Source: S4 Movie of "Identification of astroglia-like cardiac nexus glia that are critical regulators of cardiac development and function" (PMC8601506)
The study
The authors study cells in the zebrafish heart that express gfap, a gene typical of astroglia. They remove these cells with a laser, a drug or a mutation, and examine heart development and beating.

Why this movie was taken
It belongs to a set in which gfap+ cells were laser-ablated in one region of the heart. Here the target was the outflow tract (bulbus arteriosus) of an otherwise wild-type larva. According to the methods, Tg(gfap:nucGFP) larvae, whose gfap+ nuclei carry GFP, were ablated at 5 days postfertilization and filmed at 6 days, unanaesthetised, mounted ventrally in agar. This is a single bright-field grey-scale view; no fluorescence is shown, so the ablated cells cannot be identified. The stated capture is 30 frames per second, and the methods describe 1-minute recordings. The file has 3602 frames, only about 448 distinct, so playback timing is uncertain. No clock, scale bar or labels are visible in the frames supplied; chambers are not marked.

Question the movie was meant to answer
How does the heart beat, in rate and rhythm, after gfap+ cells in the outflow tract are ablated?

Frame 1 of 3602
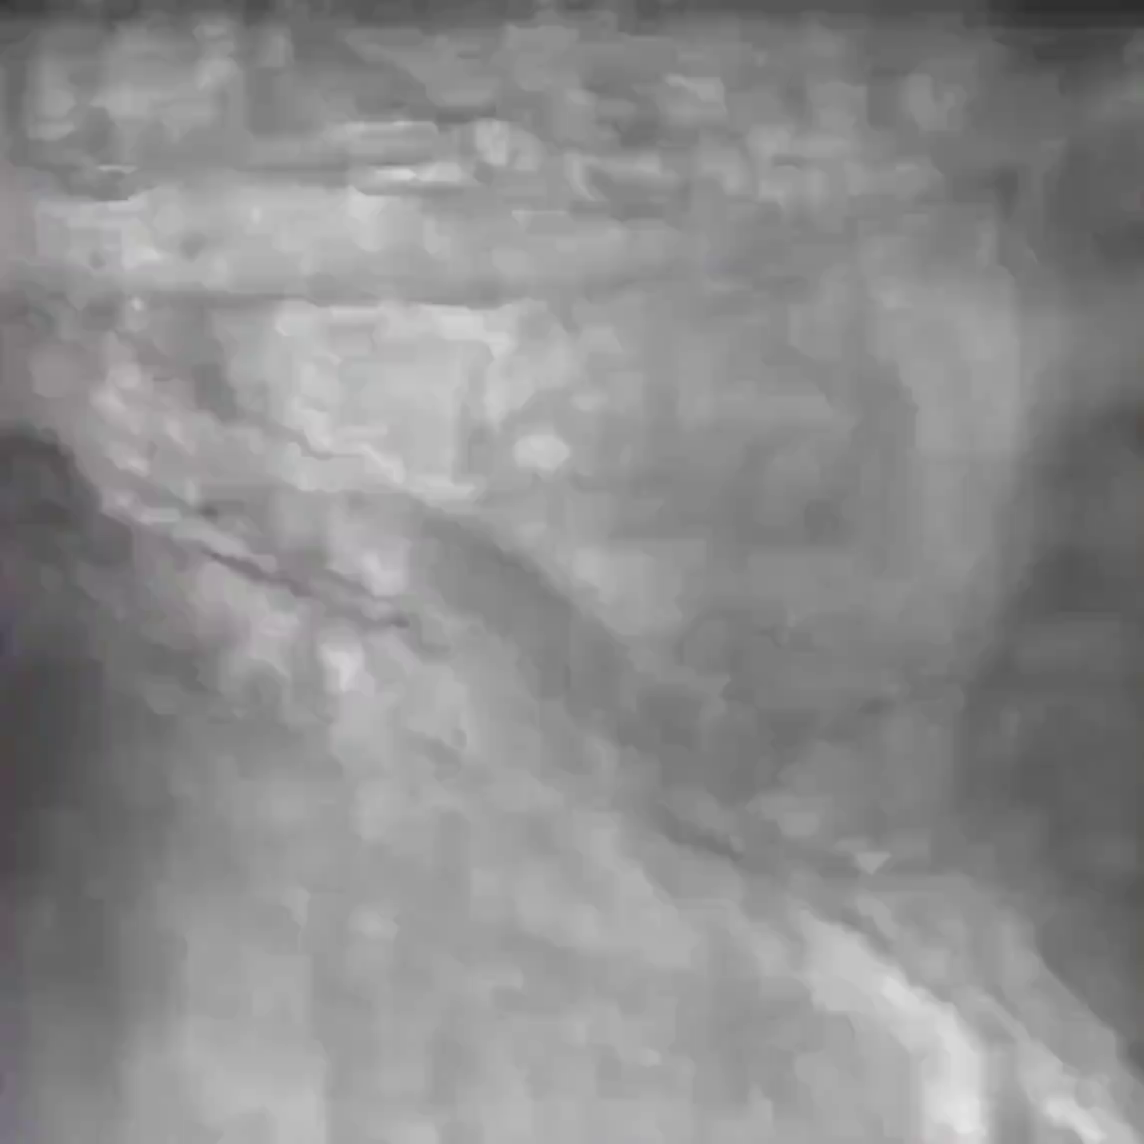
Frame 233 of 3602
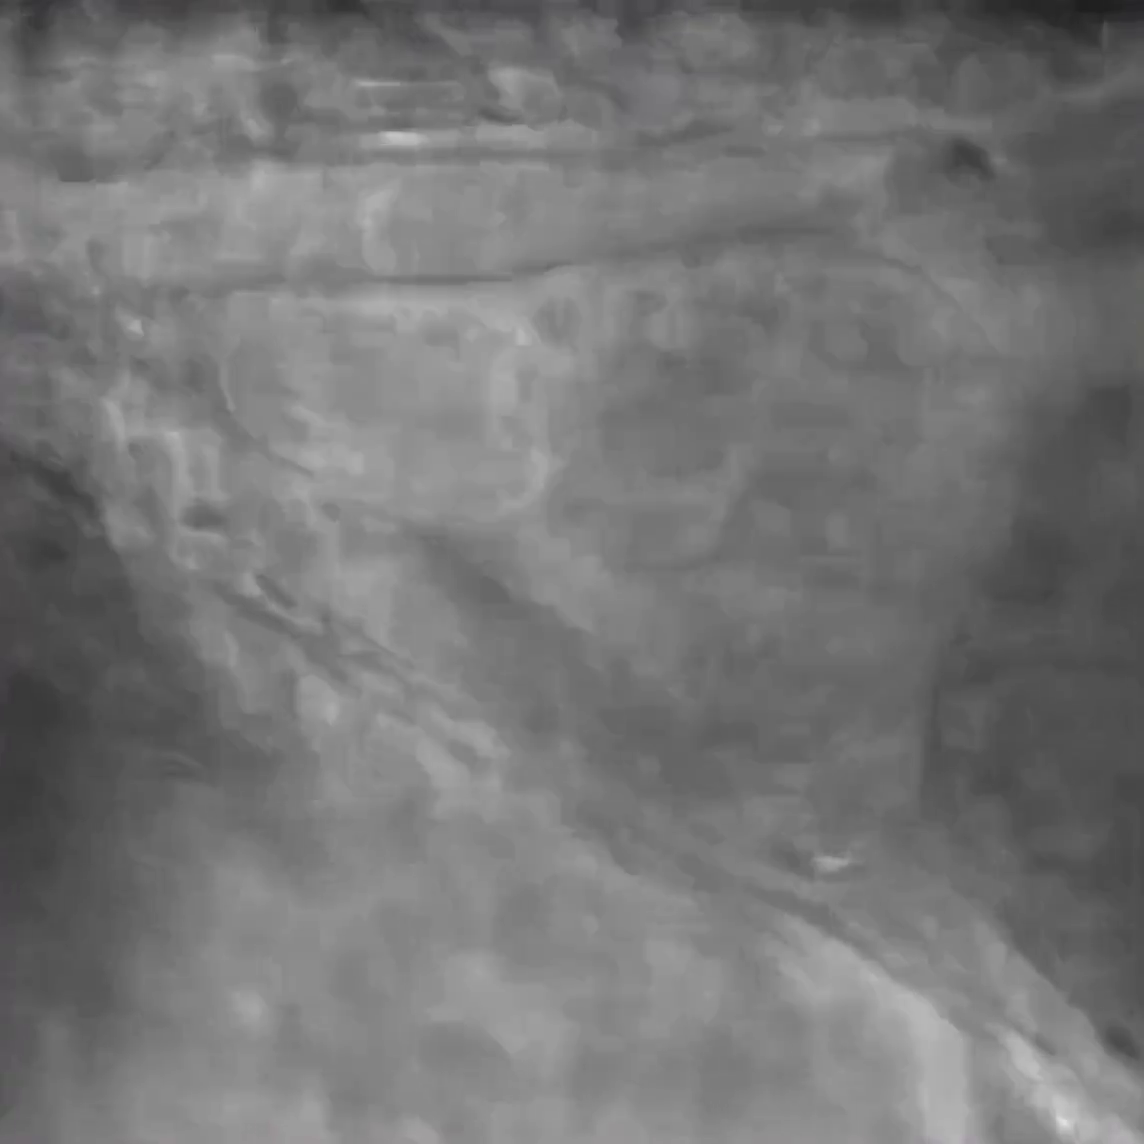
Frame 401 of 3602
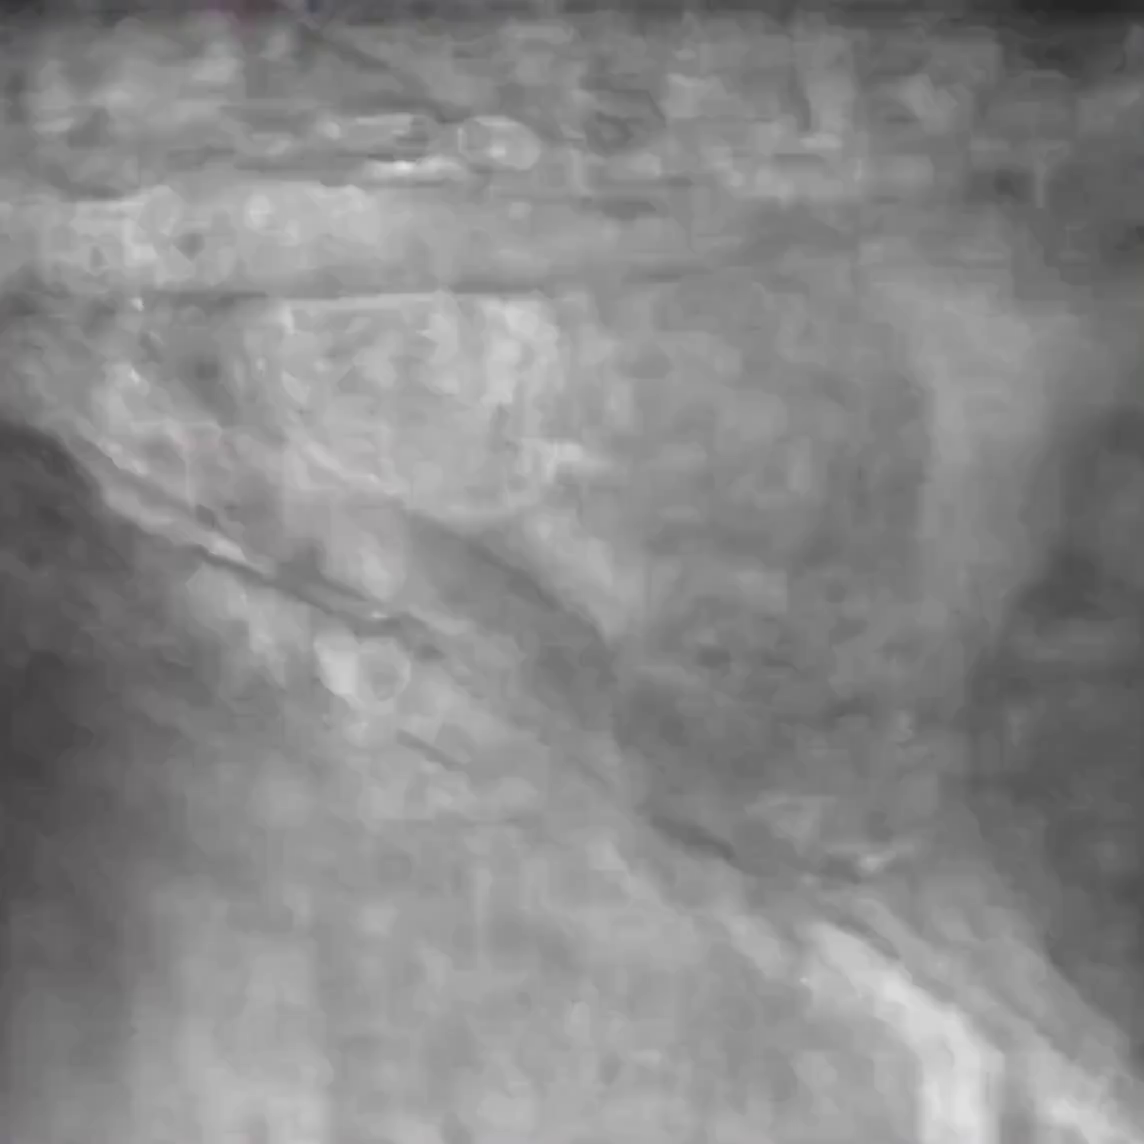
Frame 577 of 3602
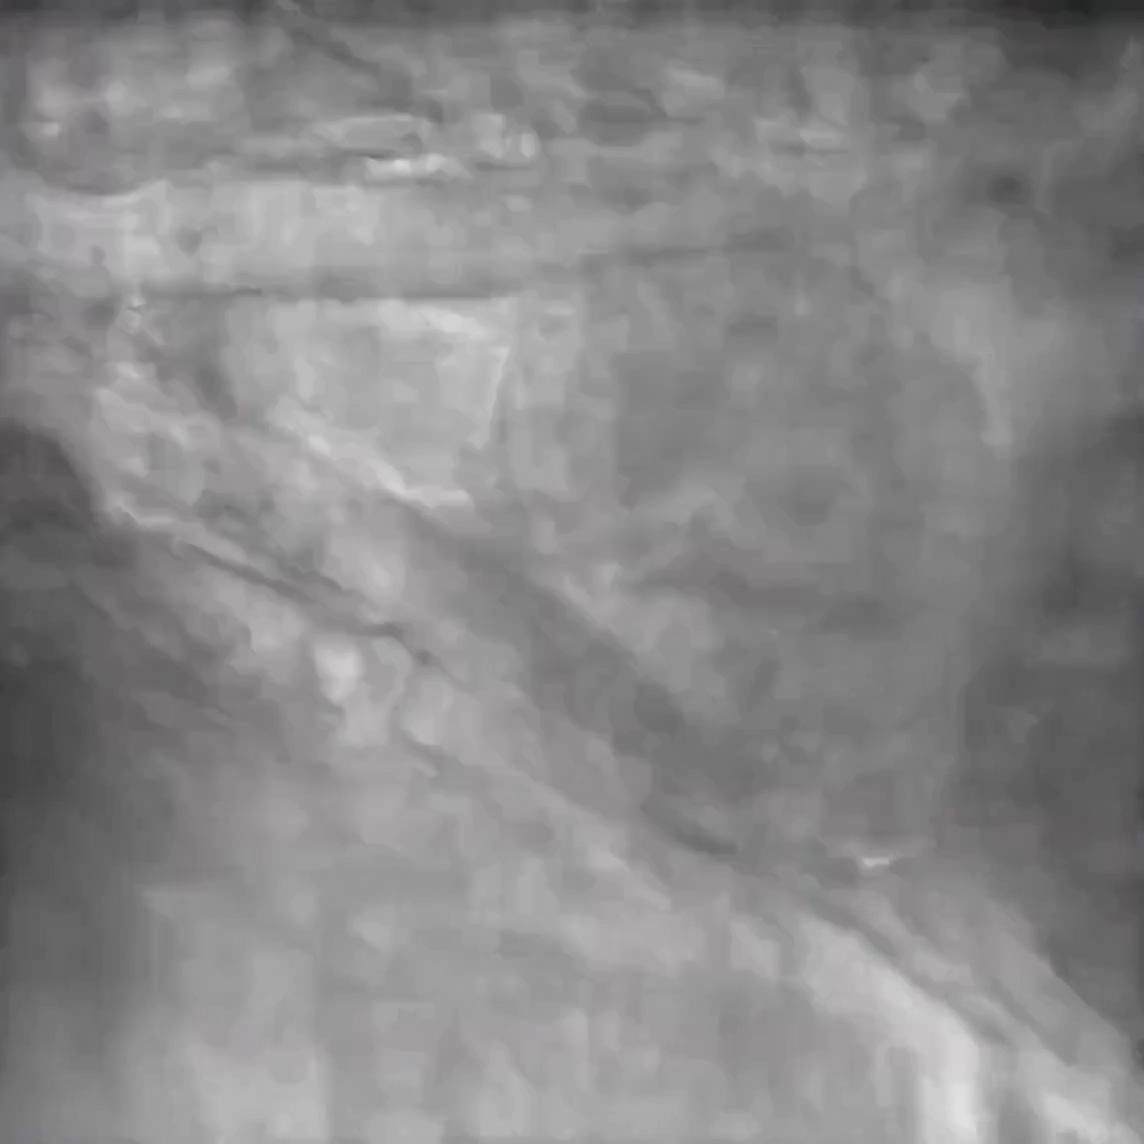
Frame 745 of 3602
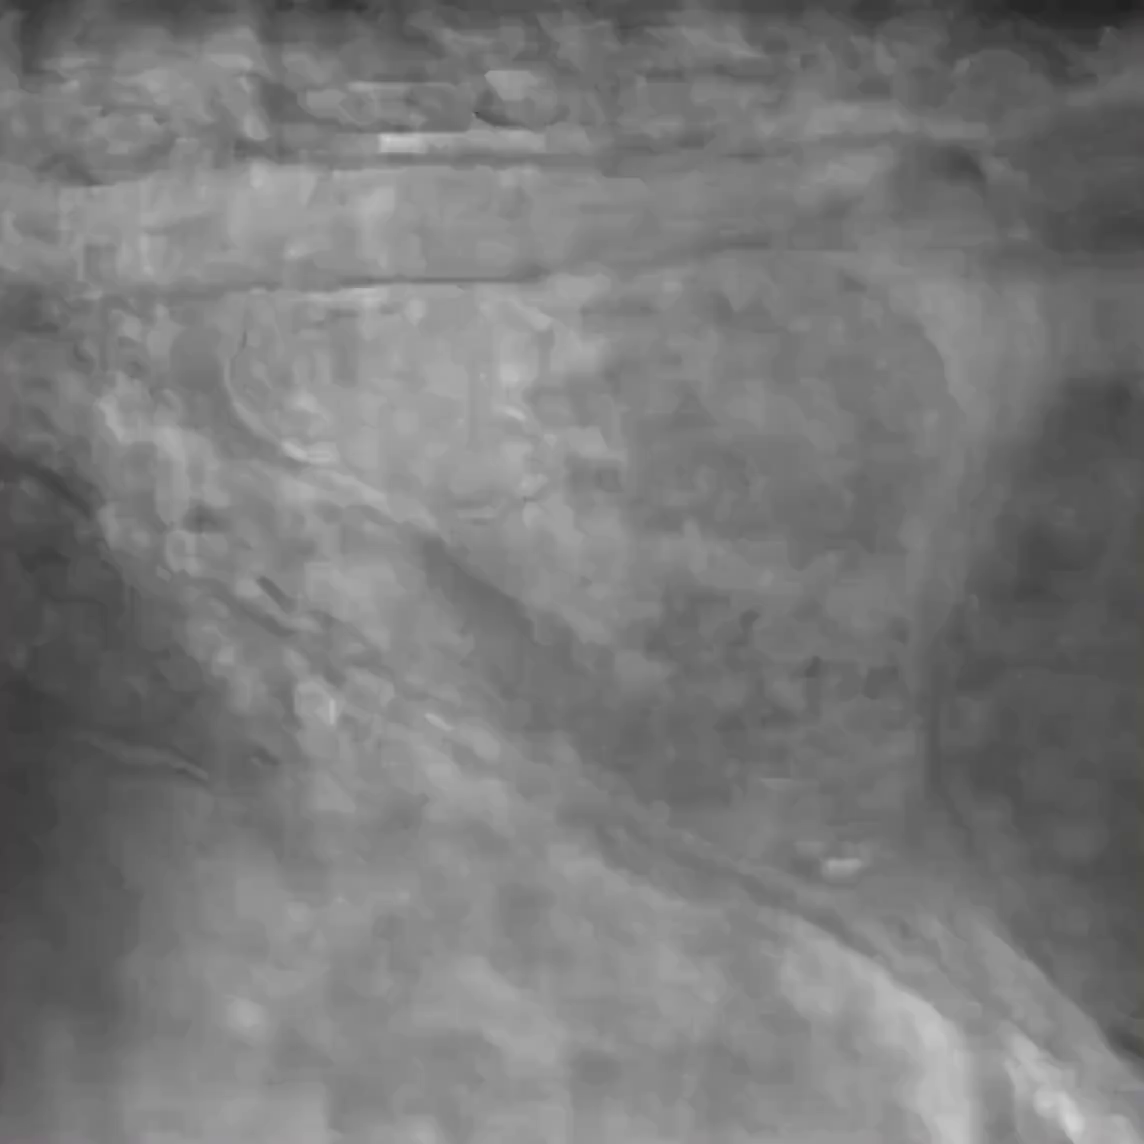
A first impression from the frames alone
The beat may be strobed: a faster mirror rate fits the same images and would reverse the order of events within each beat. The background gives about 448 distinct images. If the file spans one minute, that is about 7.5 images per second, or only two to three views per beat at 2.97 per second. A rate mirrored about the sampling frequency fits the same images. From the average image rate the mirror is about 4.5 per second. The notes' 5.6 would need a sampling clock near 8.6 per second with dropped images. A rate of about 4.5 per second is not obviously excluded physiologically at this age, so dismissing the faster reading as too fast is weaker than stated. The mirrored reading also runs the overlaid beat backward. 'Gradual ejection, quick refilling' becomes quick ejection and gradual refilling. 'Bulbus swells before the outer wall moves in' becomes 'bulbus stays stretched while the ventricle refills', which is ordinary elastic-reservoir behaviour. The regularity finding survives either way; the absolute rate, the lag direction and the comparison with the wild-type movie may not.

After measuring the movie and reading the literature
Heart movie is strobed; slow rate fits better
The zebrafish heart movie really shows only about eight to ten different pictures per second, but its uneven frame timing and the paper's own beat counts favour the slow, forward reading of the beat over a faster, reversed one.

The decisive test, full-rate footage or exact hold lengths, could not be run: only every seventh frame is available. What follows is the best that remains.

The warning contains a true part. The movie was said to be captured at 30 frames per second, yet pictures are held for several file frames. Thirteen of 514 decoded neighbours are identical, and five clear pictures in the brief match a decoded frame three or four frames away. Simulated holds of 6 to 6.5 frames reproduce the repeats, giving nine or ten pictures per second at an assumed 60 frames per second. The wild-type and metrn-/- movies (2 of 5 others) are coarser, about 5.9 per second, with unresolved mirror lines.

The mirror proposed fails. About 500 distinct pictures exist, so 448 is not the file's count. A 4.5 per second beat would appear at 4.04 in these frames, where there is no peak; a sharp line stands at 2.97.

The other mirror, 5.6, was tested with irregular holds. When a picture is held unusually long, its first appearance should run ahead of expected phase for 2.97 and behind for 5.6. It runs ahead in 12 of 16 pairs, mean 0.092 cycle (0.036 to 0.142). Coherence was 0.85 after drift removal and 0.80 before, against 0.82-0.88 and 0.44-0.66 simulated. Against this, four pairs do not lead, the next image is uninformative, and two of 21 labelled frames disagree, four without drift correction. If capture was perfectly regular and only display jittered, a mirror at 6 to 7 per second looks identical.

The paper's counts narrow that gap. Outflow-tract ablation gave 152 beats per minute, and no heart in Fig 8 exceeds about 165 by eye. The slow readings of five movies are 1.17 to 1.31 times the published means, so they do not match without a time-scale change that I could not verify; stride mirrors are 2.2 to 2.9 times too high in the three movies compared. In file order the atrium is emptiest before the ventricle is fullest (0.284 against 0.358 of a beat), the normal sequence, with chamber identity inferred.

I conclude that strobing is seen in this file, that the slow forward reading is likely (about 93%), and that its cause is untested. Absolute rate should not be read from the file, and fine claims about ejection speed or bulbar lag remain fragile. This is a playback or recording artefact, not a cardiac finding; aliasing in heart imaging is already described (PMC7720908).

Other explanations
(a) True beat about 4.5 per second: needs a 7.5 per second clock. A constant 8-frame hold would give about 64 repeats at stride 7, seen 13; no folded peak at 4.04 Hz. <1%.
(b) True beat 5.60 per second with irregular refresh: predicted lead sign is wrong in 12/16 held pairs and coherence is too high for it; over twice the published 152 per minute. About 2%.
(c) True beat about 5.9-7 per second folded about a regular capture clock with display jitter: same pixel signature as the slow beat. Excluded only by published counts and the stated 30 fps; it needs about 350-420 per minute at 60 fps. About 3%.
(d) No strobing, a fresh image at 30 per second: disfavoured by repeats 7 frames apart and by matches across 3-4 frames. About 2%.

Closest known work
PMC7720908 (opened at passages): says strobed zebrafish-heart imaging is subject to aliasing, so observed motion may not represent the real sequence. Same principle; cause there is illumination, here refresh of the file. PMC8601506 (source, opened): gives the rate and capture speed but does not discuss the strobed files. PMC5944013 (opened, no matching passage); PMC8533103 and PMC8771564 (search openings only): larval heart-rate and contraction imaging. What is left as new: only the technical note that these deposited movies are coarsely refreshed; nothing biological.

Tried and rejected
Exact hold lengths: not recoverable. Labels at non-mod-8 frames: 12/20 for both rates, no discrimination. Estimated update times: they inherit the stride and cannot separate mirrors. Line width in S1/S3: equal, no separation. Image after each freeze: +0.019, not decisive. Regular-clock simulation: mirror indistinguishable, which counts against a pixel-only verdict. Blood-cell direction: not attempted. Freeze-sign test in S2 and S6: not run, tool calls used up.

